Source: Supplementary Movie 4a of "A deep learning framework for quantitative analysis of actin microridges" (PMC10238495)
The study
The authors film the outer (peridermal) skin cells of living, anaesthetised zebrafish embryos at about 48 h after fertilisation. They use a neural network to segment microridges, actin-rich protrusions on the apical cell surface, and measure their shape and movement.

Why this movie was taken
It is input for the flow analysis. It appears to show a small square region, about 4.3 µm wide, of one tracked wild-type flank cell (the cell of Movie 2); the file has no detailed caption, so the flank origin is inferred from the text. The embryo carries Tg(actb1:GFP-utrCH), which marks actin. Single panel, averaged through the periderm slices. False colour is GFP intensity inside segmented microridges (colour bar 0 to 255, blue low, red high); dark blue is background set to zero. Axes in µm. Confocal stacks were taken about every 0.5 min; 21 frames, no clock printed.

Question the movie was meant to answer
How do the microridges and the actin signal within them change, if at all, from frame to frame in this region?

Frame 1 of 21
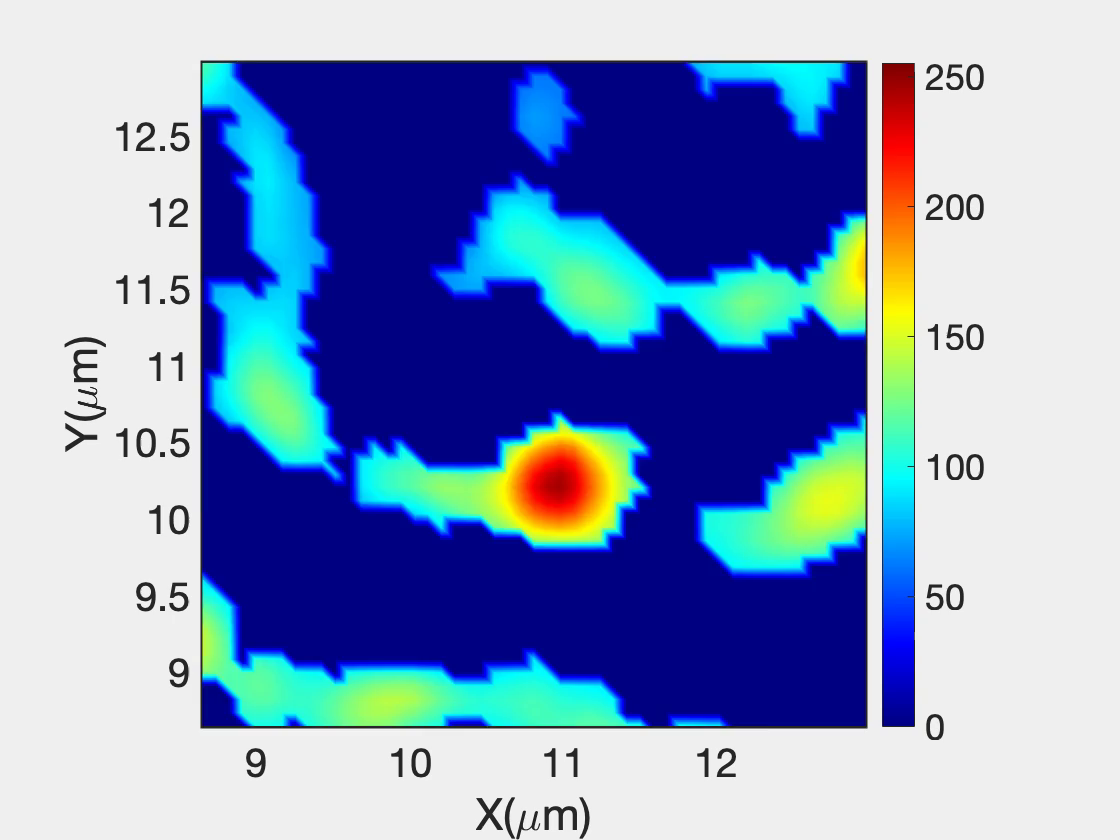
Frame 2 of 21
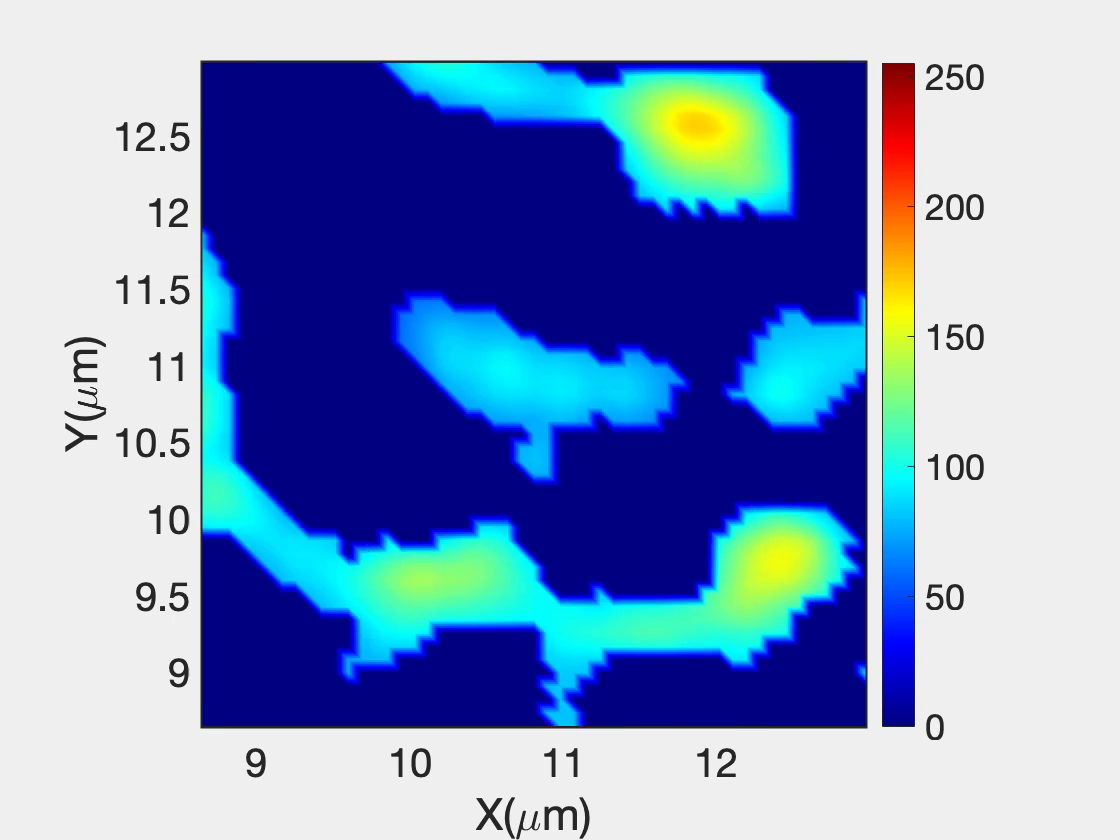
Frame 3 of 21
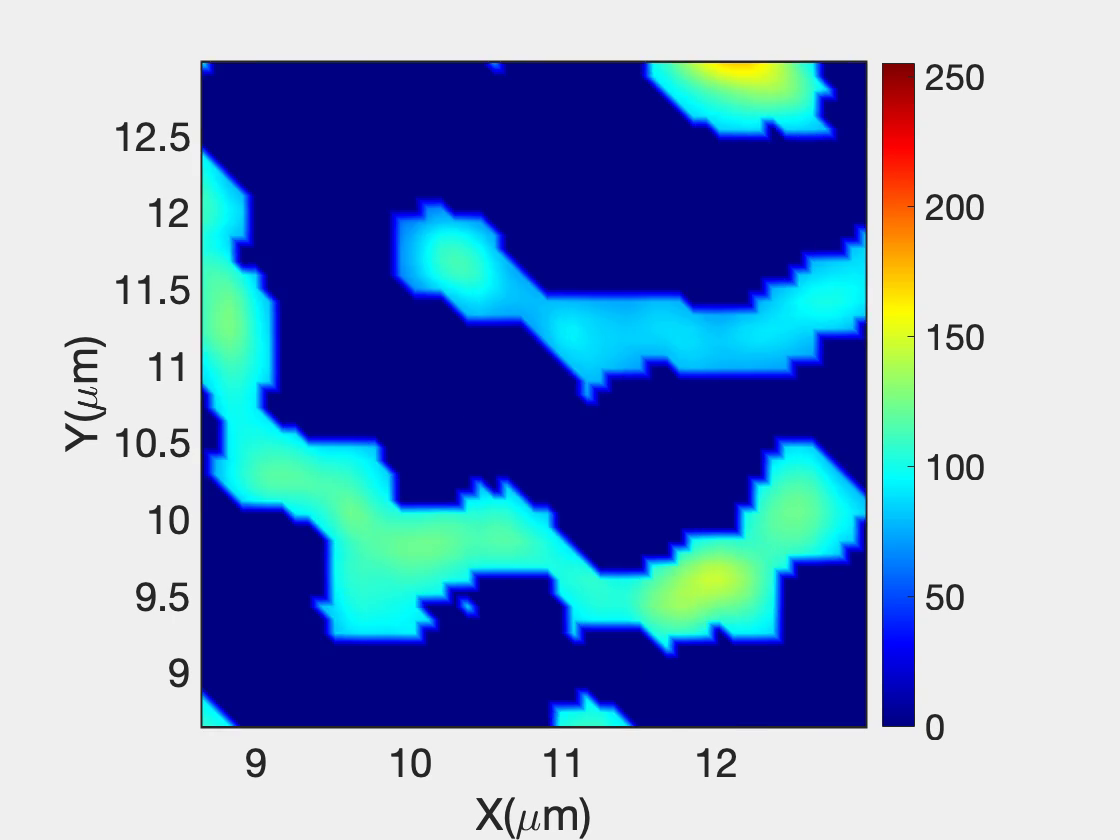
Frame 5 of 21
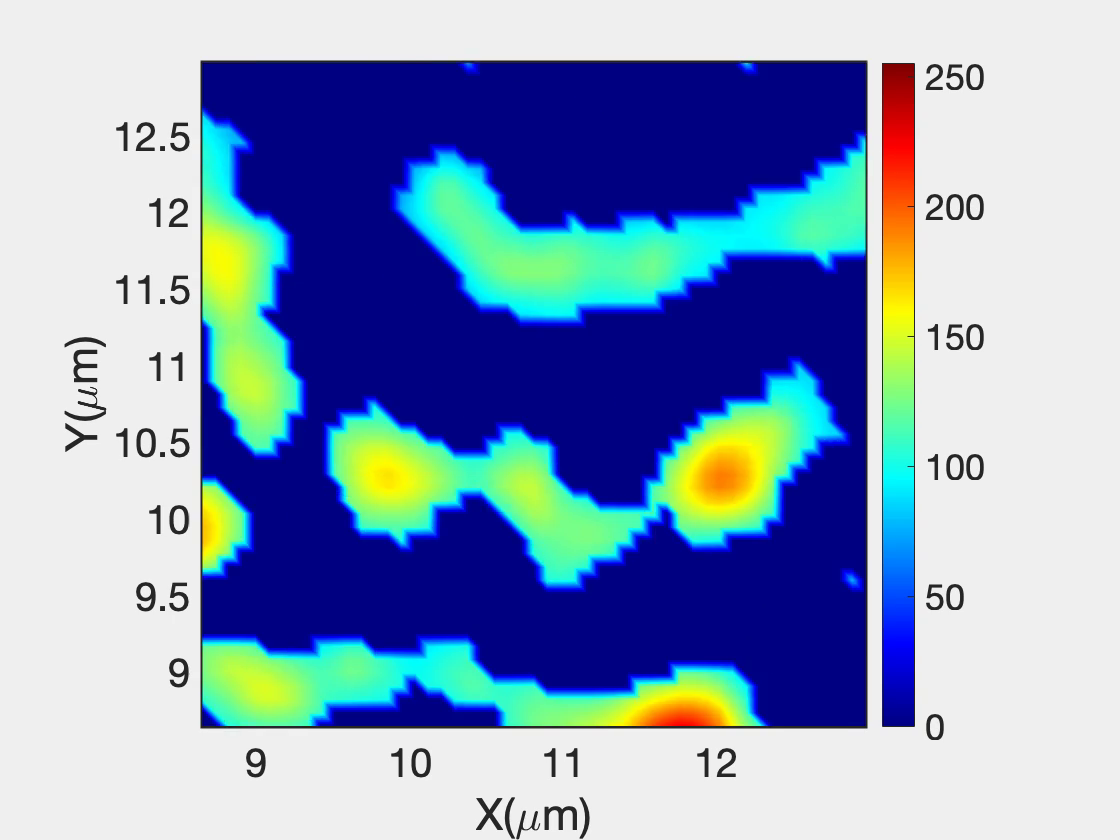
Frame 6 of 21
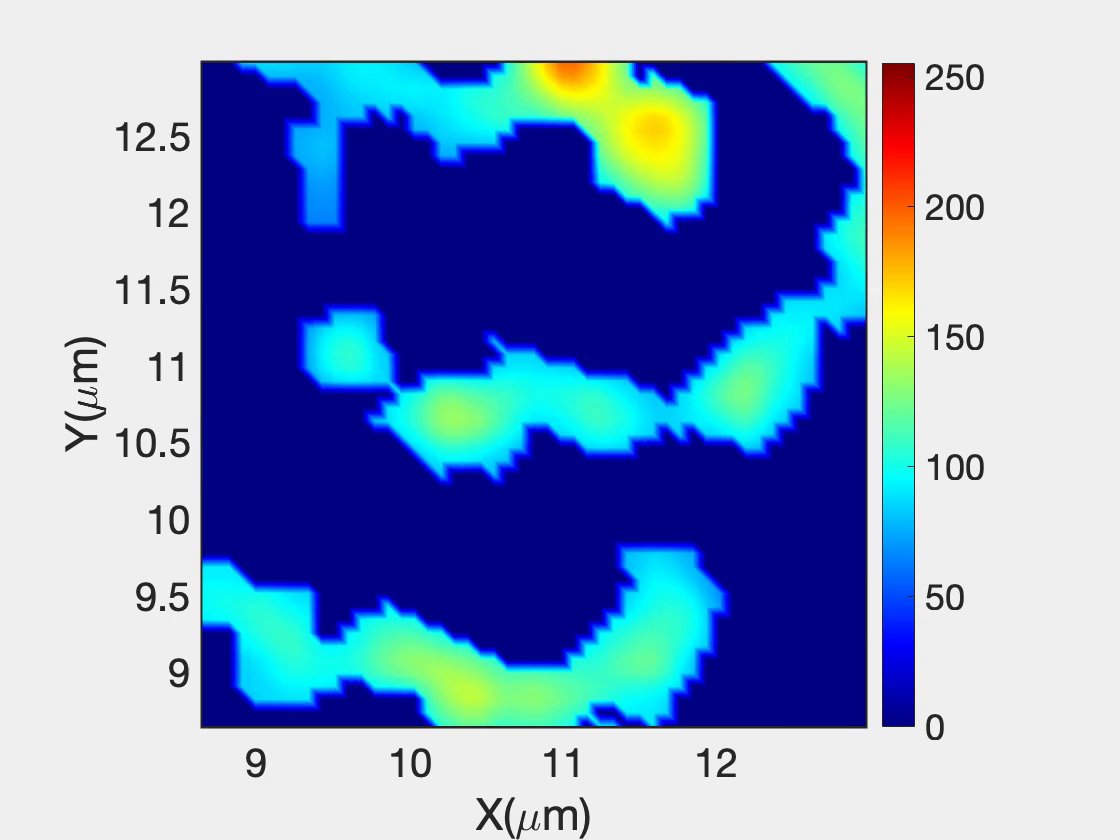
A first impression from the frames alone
Frames are probably stored in text-sorted rather than time order. The frames show abrupt pattern mismatch at 10-11, 11-12 and 13-14. Frames 11 and 14, 10 and 12, and 21 and 1 resemble neighbours. The order 11, 14-21, 1-10, 12, 13 is exactly what results if frames numbered 1-21 are sorted as text with a character after the number that sorts after digits (10-19, 1, 20, 21, 2-9). This matters because flow or strain computed at those steps would compare moments minutes apart. The naming cause is inference.

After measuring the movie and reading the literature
Published skin-cell movies play frames out of order
In 2 of 2 zebrafish skin cells tested, the published movie frames almost certainly follow alphabetical file-name order (10-19, 1, 20, and so on) rather than time order, although the printed clocks treat that order as real time.

Two decisive checks could not be run: raw timestamps and the actual file names were not available. What follows rests on the images of two cells.

Microridges on zebrafish periderm cells bend, merge and break while the overall pattern persists, so frames half a minute apart should resemble each other more than frames minutes apart. The first reader saw this fail at three steps and proposed that frames were sorted by name.

The 4.3 µm crop cannot settle it, because the region jumps with the cell's bounding box. In the flank cell inferred neighbours correlate at 0.22 as cropped and 0.74 aligned (filters differ, so this is approximate). I therefore aligned the whole cell in Movie 2, allowing shift and scale. All 17 intact steps give 0.68-0.82. Only 10-11, 11-12 and 13-14 fail, at 0.33-0.43, while the three predicted joins give 0.75-0.78. The proposed order ranks first of 27,360 three-cut rearrangements. Alignment without scale was too weak.

The independent yolk cell of Movie 1 is the stronger test. The same rule predicts seven breaks, exactly the seven lowest of 42 steps. Isolated frames 11, 22 and 33, unlike their shown neighbours, join each other and frame 38, and the last frame joins the first at 0.80. Remodelling or focus loss does not explain that. Blind ordering departs from the rule only at frames 40-42. So 2 of 2 cells and 10 of 10 breaks fit.

The cause is inferred. Image labels in the supplement's text layer, from other cells, read as cell17t42_... and cell1t5_...: an unpadded index followed by an underscore, which sorts as 10-19, 1, 20-29, 2. Direction of time rests on this rule.

Printed clocks treat the stored order as real time. Movie 5, on moving actin clusters, matches Movie 1 shown frames 19-26, so its '12.2 min' point is frame 22, by inference about 15 min from its plotted neighbours; its clock runs one frame later than Movie 1's. Fig. 5 uses an intact pair. If Supplementary Fig. 4 used these sequences, its time axis is scrambled for these cells, which bears on the claimed 'temporal periodic fluctuations'.

Against a wider claim, strain is not raised at broken steps at the same index in either flow movie, and neither flow test shows which order was used. Time-averaged strain may survive. What I read of the paper does not mention the order.

Deciding check: sort the frame files by number and rerun the flow and cluster traces.

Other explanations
1. Real abrupt remodelling or contraction (<1%): would not make isolated Movie 1 frames 11, 22, 33 and 38 join each other (0.79, 0.65, 0.75), nor close 43 onto 1 at 0.80.
2. Focus, drift or crop jitter (about 1%): jitter is real, but after alignment the breaks remain and the joins recover. Against: the Movie 2 result needs scale alignment.
3. Tracked-cell swap or segmentation fault (<1%): breaks are in the grayscale images and the frames match others in the same movie.
4. Another scramble, such as a sort with '.' after the number (<1%): scores below the shown order in both movies. A small local swap inside Movie 1 frames 40-42 is not excluded.
5. Time-reversed order (about 1-2%): images cannot exclude it; only the file-name rule does.
6. Only the movies were shuffled and the published numbers used the right order (about 15%): against it, Movie 5 plots its intensity profiles beside images in the shuffled order. For it, the flow maps do not single out the shown next frame, and strain is not raised at the broken steps at the same index.

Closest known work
PMC10238495 (source, passages opened): same movies, no mention of the order in what I read. PMC4309568 (nearest other paper opened, passages): GFP-UtrCH time-lapse shows microridges bending, merging and breaking while the pattern persists; same biology, no frame-order issue. PMC4994289 and PMC8357140 (abstracts only, not opened): gene-name conversion by spreadsheets, another silent file-handling error. Searches for an erratum and for sort-order errors found nothing on this paper. That text sorting misorders unpadded numbers is common knowledge. What is left as new is only that it applies to these two cells' movies and reaches Movie 5.

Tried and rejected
Raw pixel differences in the crop: ambiguous. Shift-only alignment of Movie 2: too weak, join 21-1 only 0.26. Strain in 4b and 3b: at the same index broken steps are not raised (p 0.60-0.77). Offset by one frame, 4b is raised (p 0.011-0.017, uncorrected) but 3b is not (p 0.64-0.70); the first reader's strain-outlier prediction is therefore not supported. Own Horn-Schunck flow against the divergence panel: mean r 0.02-0.05, uninformative (the paper uses Lucas-Kanade). Divergence against frame difference: at broken steps the inferred true next frame beat the shown one in 2 of 2 testable steps in 4b; in 3b results were mixed. Neither decides which order the flow used. In-cell mean intensity: no clear bleaching trend to serve as a clock.

